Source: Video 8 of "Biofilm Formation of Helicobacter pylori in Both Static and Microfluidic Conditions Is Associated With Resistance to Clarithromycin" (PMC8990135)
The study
The authors compare clinical H. pylori strains with different antibiotic resistance profiles, asking how resistance relates to biofilm formation, using static cultures, a microfluidic system and electron microscopy.

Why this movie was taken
It is one of six time-lapse movies, one per selected strain, used to measure autoaggregation. This one should be strain 1CML, a clinical isolate resistant to clarithromycin, metronidazole and levofloxacin. Live bacteria in liquid medium (BHI broth with 2% fetal calf serum, about 10^8 CFU/mL) sit in a microfluidic plate with the flow off, at 37°C in microaerophilic conditions. Green is CFSE, a non-toxic dye added to make the bacterial cells visible, about 10 min before the start. The paper does not explain the white areas. Single panel, inverted fluorescence microscope; one picture per minute for 1 h (about 61 distinct frames). No clock or scale bar is visible in the frames supplied.

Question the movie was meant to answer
Does the fraction of the field covered by bacteria change over one hour without flow, and if so, how?

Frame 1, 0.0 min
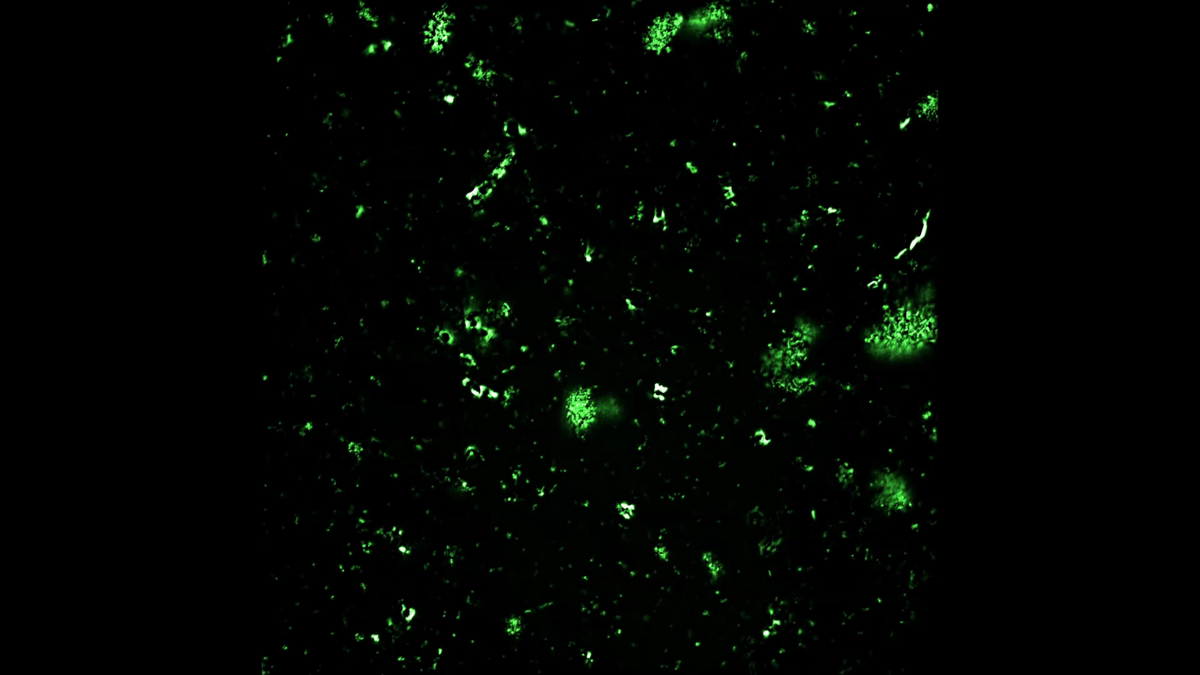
The bacteria are *H. pylori*, a gastric pathogen that normally swims with polar flagella but can also stick to its own kind. In other work, this autoaggregation depends on outer-membrane proteins and surface sugars, with vesicles and extracellular DNA helping to hold biofilm cells together. CFSE generally enters cells, is cut by their esterases and binds their proteins, so the signal shows where stained bacteria are, not matrix or adhesins. With the flow off, cells can meet by swimming, diffusion or settling, and no shear pulls weak contacts apart. *H. pylori* typically takes hours to divide, so a large change in coverage within one hour would more probably reflect cells arriving, attaching or clustering than growth.

This multiresistant isolate is already partly aggregated. Many single cells or very small groups lie scattered across the field, alongside a few dense clusters in which separate bacteria still give a granular texture. Several clusters have hazy parts, such as the one beside the central aggregate, which suggests they extend out of the focal plane and are three-dimensional. Some bacteria seem to ring unstained centres, perhaps debris or matrix. The white patches may be densely packed or heavily stained cells, or saturated signal. Most of the surface is still free, and one frame cannot show whether these clusters are growing.

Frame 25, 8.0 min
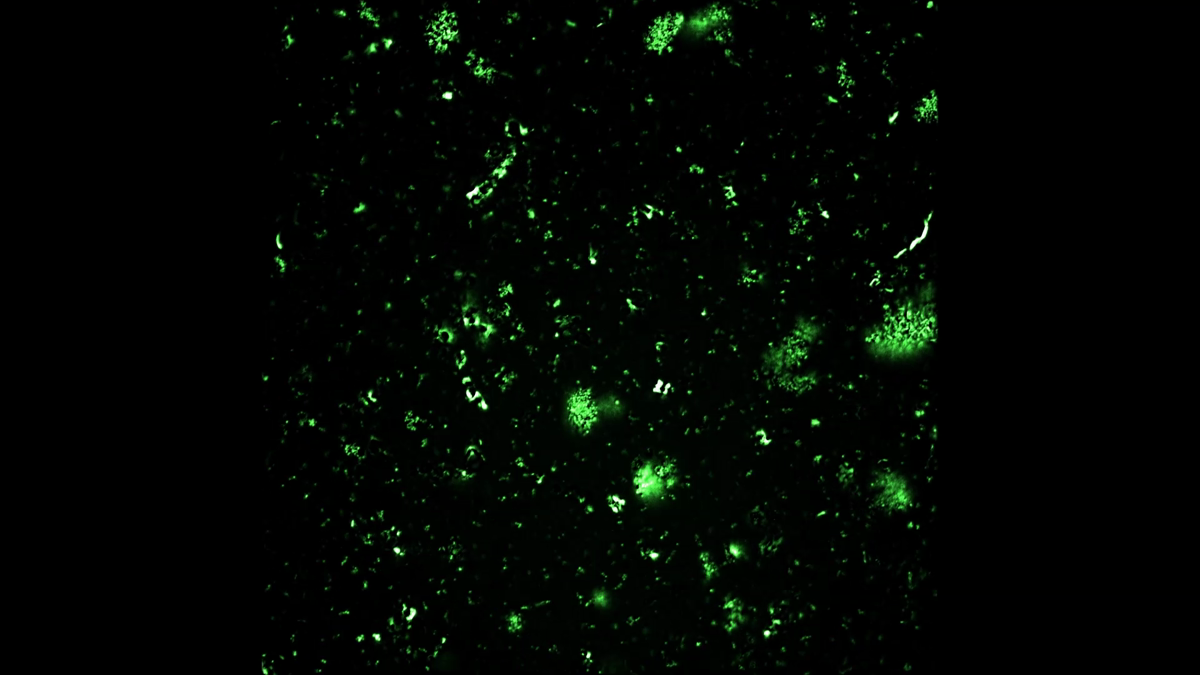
The bacteria cover the surface quickly, in two ways: ready-made aggregates arrive from the liquid, probably by settling now that nothing stirs the medium, and scattered cells accumulate between them. The covered fraction rises from about 6.7 to 8.7% of the field, somewhat more than half of it through new clusters, while cells and small groups outside aggregates increase by about a quarter. The clearest arrival lies just beyond the central aggregate: a faint haze at 4 min strengthens, shows its first granules at 6 min, and is a dense, bright clump by 7 min. Smaller groups toward the lower and upper edges also come in blurred and then sharpen, and another is still hazy at 8 min. Neighbouring clusters keep their focus, so a sudden focal shift is unlikely, and minutes are far too short for division to build such a clump. Single cells converging on the spot would not first appear as a haze.

The older large aggregates barely change in outline, so their cells hold together and recruit few visible newcomers. Several small bright groups turn or shift, such as the lobed one beside the new arrival, suggesting they cohere but are only loosely anchored. Adhesion that built the arriving clumps therefore probably acted earlier, in suspension.

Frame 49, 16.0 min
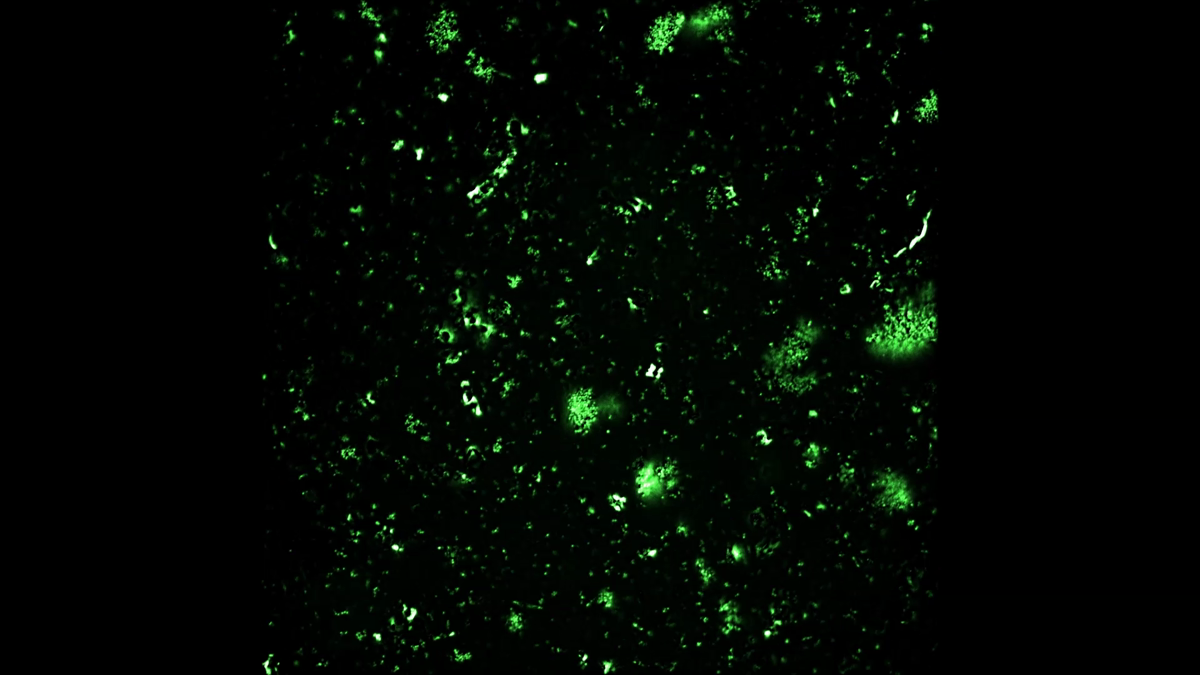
The bacteria keep gaining ground steadily, now more by scattered cells and very small groups than by large aggregates. Coverage rises from about 8.7 to 10.0% of the field, and cells and small groups outside aggregates increase by about a fifth. No arrival matches the earlier large clump, but small ready-made groups still come down. The hazy group toward the lower edge has resolved into granules by 9 min. Late in the interval, a cluster appears between the central and far-side aggregates, and a faint haze below the previous arrival gives way to a small group. Compact, intensely stained groups also appear near the top, apparently already assembled, which fits settling or drifting in better than division.

Most large aggregates hold their outlines, with little visible merging or infilling. The exception is the granular one at the upper edge, whose CFSE signal falls by about a quarter while its neighbour's does not. Its granules stay sharp, so simple loss of focus is unlikely; its cells may be leaving, thinning out or losing dye. A bright, lobed pair above the central aggregate creeps away while keeping its shape, and a ring-like group near the unstained centres turns. These groups probably bind one another more firmly than the surface. Residual fluid motion or thermal jostling could move them; the frames cannot show whether flagella contribute.

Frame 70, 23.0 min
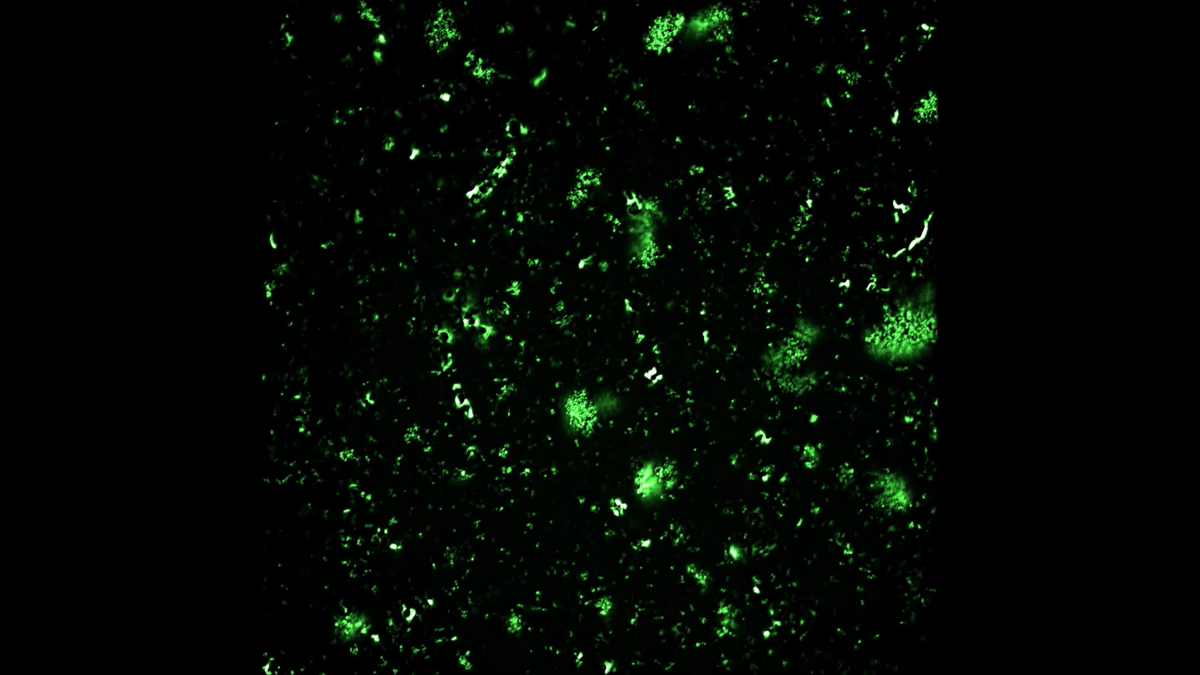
The bacteria gain coverage mostly in a burst between about 16 and 20 min, when three ready-made aggregates come down; growth in coverage is slower afterwards. The largest, elongated one is a haze at 17 min beside a small, intensely stained group above the central aggregate. It shows granules at its far end a minute later, while its middle is still blurred at 23 min, so it probably stands up from the surface. A clump near the lower corner resolves over the same minutes. The third, a very faint haze at 18 min, becomes granular at 19 min and a loose cluster of separate bacteria by 20 min. Such abrupt steps suit settling of a few large clumps, but scattered cells and tiny groups also keep increasing, by about 7%, so the two routes run together. By 23 min, a compact, intensely stained group has also appeared beside the long, bright filament near the far side.

Once down, the three newcomers keep their outlines, neither dispersing nor visibly growing. The elongated one touches its bright neighbour, but the contact may be chance rather than adhesion. A compact group near the top becomes elongated by 17 min, probably by turning, so small groups remain loosely held.

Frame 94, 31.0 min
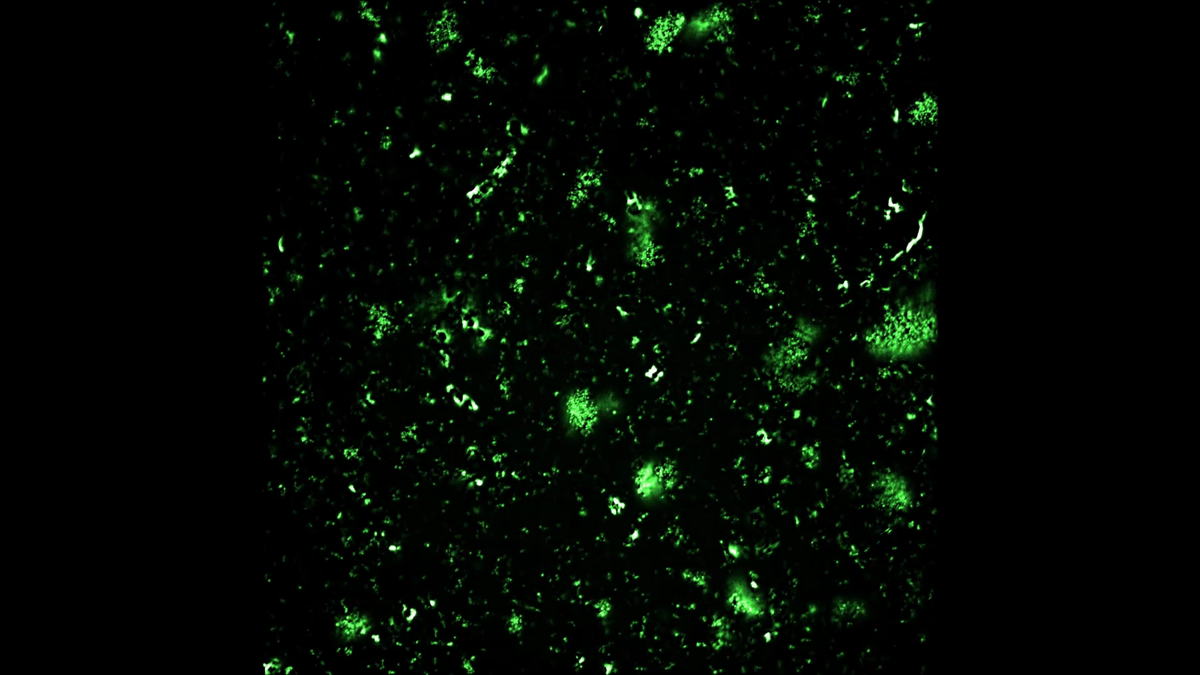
The bacteria gain coverage in a further burst after a lull: little is added until about 28 min, then ready-made aggregates land over the next three minutes. A haze is present beside the unstained centres by 26 min and is still blurred at 31 min, so it probably lies above the focal plane. Next to it, another haze first seen at 28 min resolves into a loose cluster of separate bacteria by 31 min. Toward the lower edge, a dense clump is absent at 29 min yet bright at 30 min, while its smaller neighbour goes from faint haze to granules. The dense clump's abrupt arrival fits faster sinking of large, compact aggregates, though sideways drift is possible. Scattered cells and very small groups increase too, by about 13% over the interval, so the visible landings are only part of the gain.

The settled large aggregates again keep their outlines, so growth by recruitment remains undetectable. A short, bright group above the lobed pair swings repeatedly between upright and sideways while staying nearby, which suggests a weak tether or thermal tumbling; the frames cannot exclude flagellar activity.

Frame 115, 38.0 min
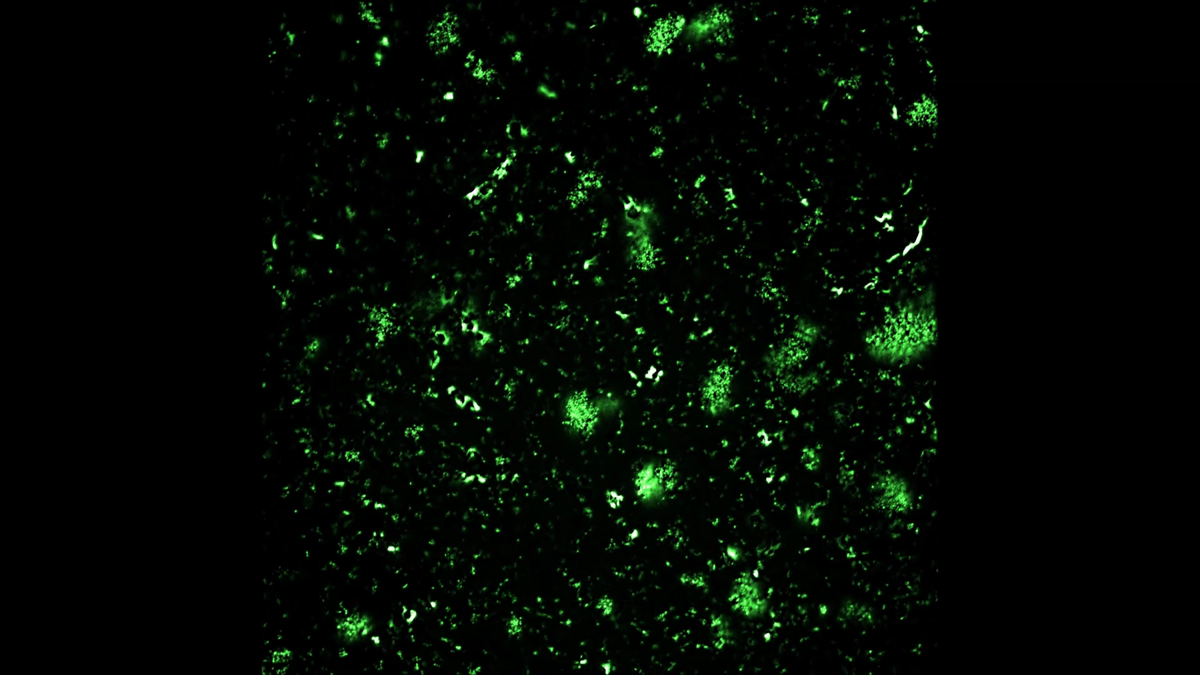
[38.0 min] The bacteria add almost no coverage until about 36 min, then another ready-made aggregate lands between the central and far-side clusters. It is a broad, faint haze at 36.7 min and a compact, granular clump by 38 min, while its neighbours stay equally sharp. That narrowing as it comes into focus is strong support for descent from the liquid rather than assembly on the surface. A smaller, still blurred group also appears nearer the lower edge by 38 min, so delivery continues in bursts.

The dense clump that landed near the lower edge by 31 min changes from a smeared, oblique mass to a rounder cluster of separate bacteria within a few minutes. It probably tips or relaxes onto the surface, so aggregates can rearrange briefly after landing and then hold. The haze beside the unstained centres stays blurred, suggesting that it is propped above the surface rather than still sinking. Older aggregates keep their outlines, with no visible recruitment.

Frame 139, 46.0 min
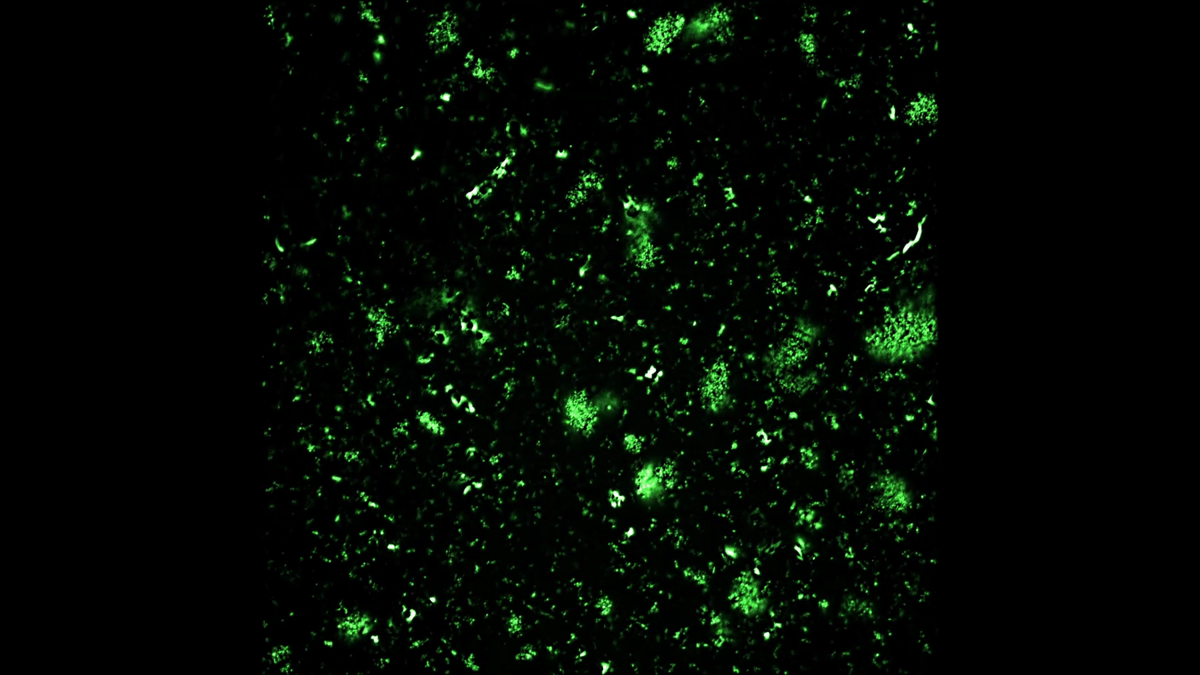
The bacteria add coverage in a run of small deliveries, mostly between about 39 and 43 min, instead of one large landing. Left of the central aggregate, a broad haze at 39 min becomes a compact, granular, elongated group at 40 min. Between the central aggregate and the large clump that landed in the first 8 min, another haze at 40 min is a tight cluster by 41 min, and a third, near the lower edge at 42 min, has resolved by 44 min. Near the lower far side, a smeared group at 43 min sharpens into bright, intensely stained streaks by 46 min. Most narrow as they sharpen, again favouring descent over assembly on the surface. These arrivals are smaller than many earlier ones, perhaps because smaller aggregates sink more slowly, though sampling a few events cannot establish that.

The clump that landed by 38 min is now granular, but one margin stays blurred, so it probably stands in several layers. The large aggregates keep their outlines even with newcomers nearby, so fusion remains undetectable. The elongated newcomer turns between 44 and 46 min, so it is not yet firmly anchored. A small chain below and to the left of the central aggregate bends and partly separates around 42 min, suggesting flexible, weak contacts within the smallest groups.

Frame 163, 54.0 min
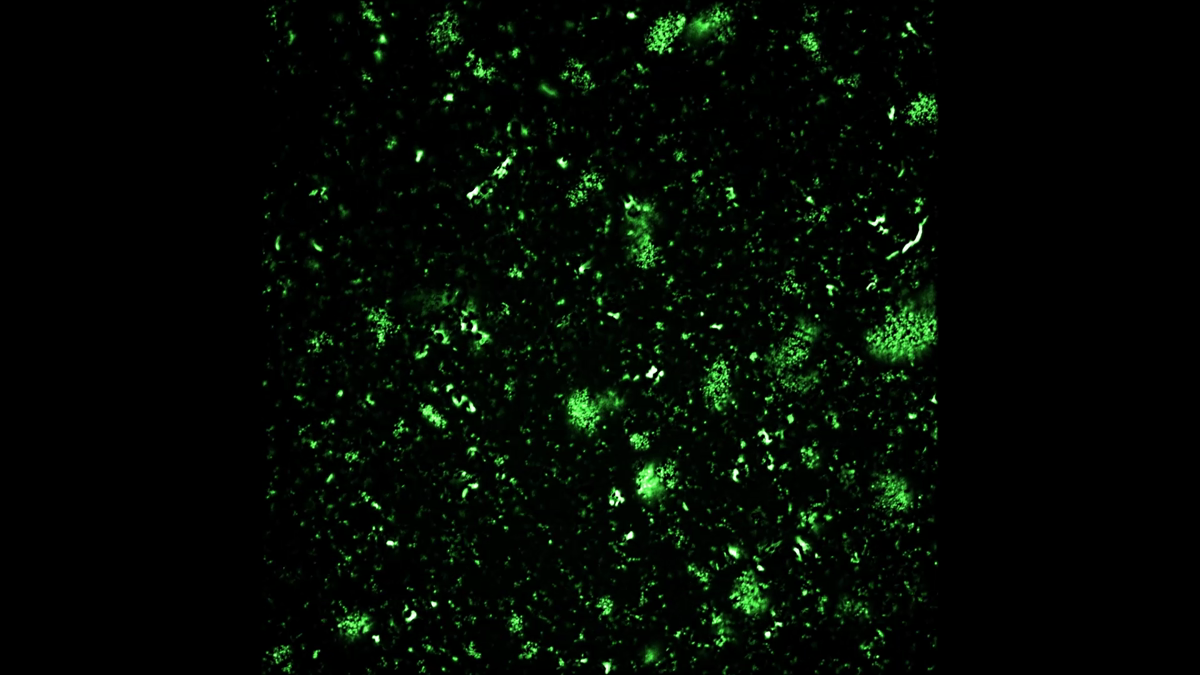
The bacteria add coverage slowly until about 51 min, then a few small groups come down. One compact, intensely stained group arrives beyond the large clump below the central aggregate: it is a haze at 51 min and sharp by 52 min, next to a similar small group already there. Near the upper edge, a barely visible haze at 52 min is a loose cluster of separate bacteria by 53 min, and another group near the lower edge is still blurred at 54 min. With cells still arriving near the hour, the liquid has probably not run out of aggregates, although these are small.

The hazy lobe beside the central aggregate, blurred since the start, begins to brighten after about 50 min and shows its first granules by 54 min, though much of it is still hazy. The central aggregate itself starts to shift slightly toward the lobe, so the two probably tip or sag together. Coverage can therefore also rise as an existing aggregate comes down into focus, without recruiting cells. The tight cluster that landed below it by 41 min creeps by roughly a third of its own width until about 50 min, then largely stays put, perhaps as its surface contacts strengthen. Other large aggregates keep their outlines.

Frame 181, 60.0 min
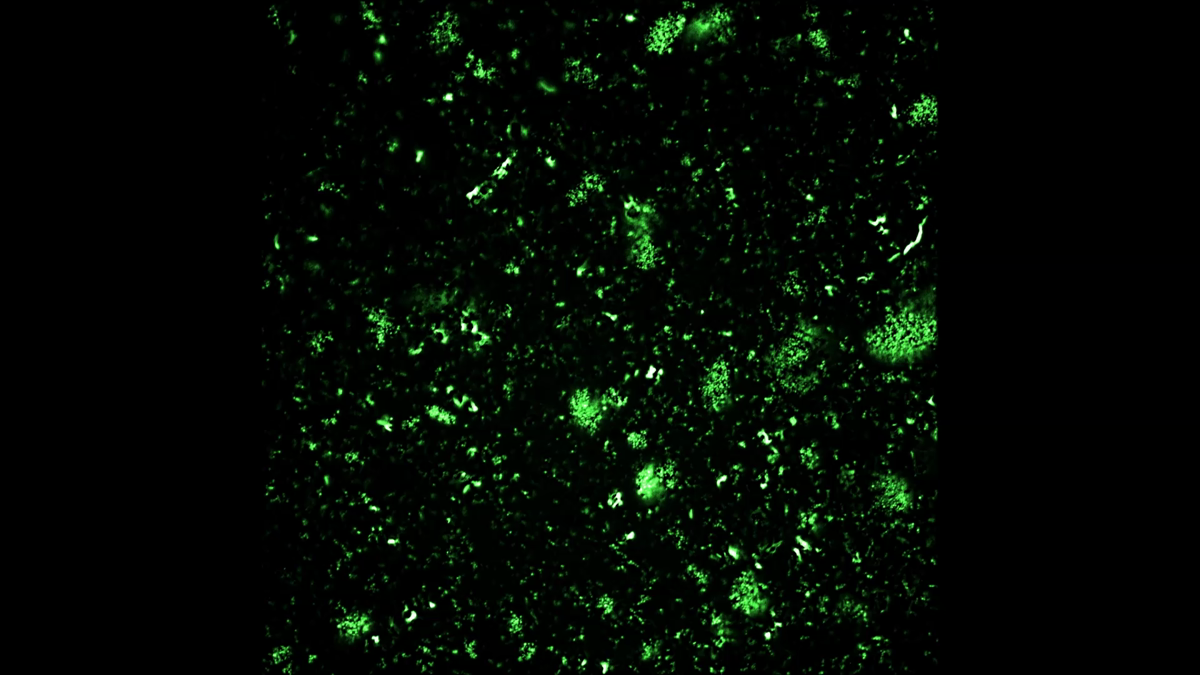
The bacteria end the hour with almost no net gain in coverage, which peaks near 56 min and then holds at about 15% of the field. Few groups arrive, and the aggregates already present keep relaxing. The hazy lobe beside the central aggregate breaks into separate granules, mainly from 56 to 60 min, while the central aggregate completes a small shift toward it, by about a tenth of its own width. Such slow, joint change fits sagging or tipping better than a sudden drop. The group near the lower edge also goes from haze to granules. A compact, intensely stained group is absent at 58 min, appears at 59 min beside the elongated group left of the central aggregate, and has changed shape by 60 min, so it probably arrived preassembled and turned.

Small groups still pivot or creep while most large aggregates hold their outlines. Over the hour, coverage more than doubles, both by delivery of ready-made aggregates and by steady accumulation of scattered cells and tiny groups, whose number also doubles. That makes coverage an indirect measure of autoaggregation: much of the cell-to-cell adhesion probably preceded landing, scattered cells add area without clustering, and this strain alone cannot link it to resistance.

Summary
*H. pylori* cells that stick together in the liquid appear to settle once flow stops, so surface coverage reflects both adhesion in suspension and delivery to the surface. At 0 min, a few dense, granular aggregates sit among scattered cells. A large clump goes from haze to a dense mass by 7 min. Further aggregates arrive at about 17–20, 28–31 and 36–38 min, then smaller ones at 39–46 and after 51 min. Most go from blurred to sharp while their neighbours keep focus, which favours descent over assembly in place.

Most large aggregates stay put and show little recruitment or fusion, while small, intensely stained groups turn and creep. The hazy lobe beside the central aggregate becomes granular between about 50 and 60 min as the aggregate shifts toward it. Between these landings, scattered cells and tiny groups accumulate steadily and roughly double in number, from about 570 to 1,300 resolved spots. Division is probably minor within an hour, but single divisions could not be resolved here.

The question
Yes, the fraction of the field covered by bacteria more than doubles, from about 6.7 to 14.9%. The percentages depend on the brightness cut-off, but the rise is 2.1- to 2.3-fold at three different cut-offs. It is fastest in the first 8 min (about 0.25 percentage points per minute), slows to about 0.1 per minute in most of the later intervals, and is flat over the last few minutes. Roughly half comes from new large clusters landing in bursts, and the rest from scattered cells and small groups. The gain is uneven across the field: coverage more than triples in the lower far-side corner but hardly changes in the opposite one, which could reflect residual drift, uneven settling or uneven illumination. About 85% of the surface remains free.

The movie answers the direction and size clearly but the cause only partly. Signal from settled aggregates varies by only a few percent after the first minutes, so brightness does not explain the doubling, although it can mimic small dips and bumps. Later work with this strain reads the rate of field coverage as the speed of autoaggregation [PMC11513322]. Here coverage does not separate autoaggregation from sedimentation, and this single strain says nothing about resistance.

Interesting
First, the groups seem to be of two kinds: granular aggregates that hold position, and compact, intensely stained ones that turn or creep. The compact ones may differ in packing, viability or surface adhesion. Confidence is moderate for the behaviour and low for the cause; viability and matrix stains with faster imaging would test it.

Second, the settled aggregates do not all behave alike. The granular one at the upper edge loses about 40% of its signal between 4 and 31 min, and its outline shrinks, while its close neighbour brightens slightly. That suggests cell loss, thinning or dye loss, not spreading. The two-part aggregate near the far-side cluster instead becomes fuller and sharper, by flattening or late recruitment; but several aggregates sharpen together after about 20 min, so a slow shared change of focus may contribute. Confidence is high for the dimming and low for either cause; confocal stacks with a viability stain would test both.

Third, some bacteria line unstained centres or form an elongated track, and both persist throughout. They may be colonising debris or matrix that nucleates clusters. Confidence is low; brightfield imaging, extracellular DNA and polysaccharide stains, and filtered medium would help.

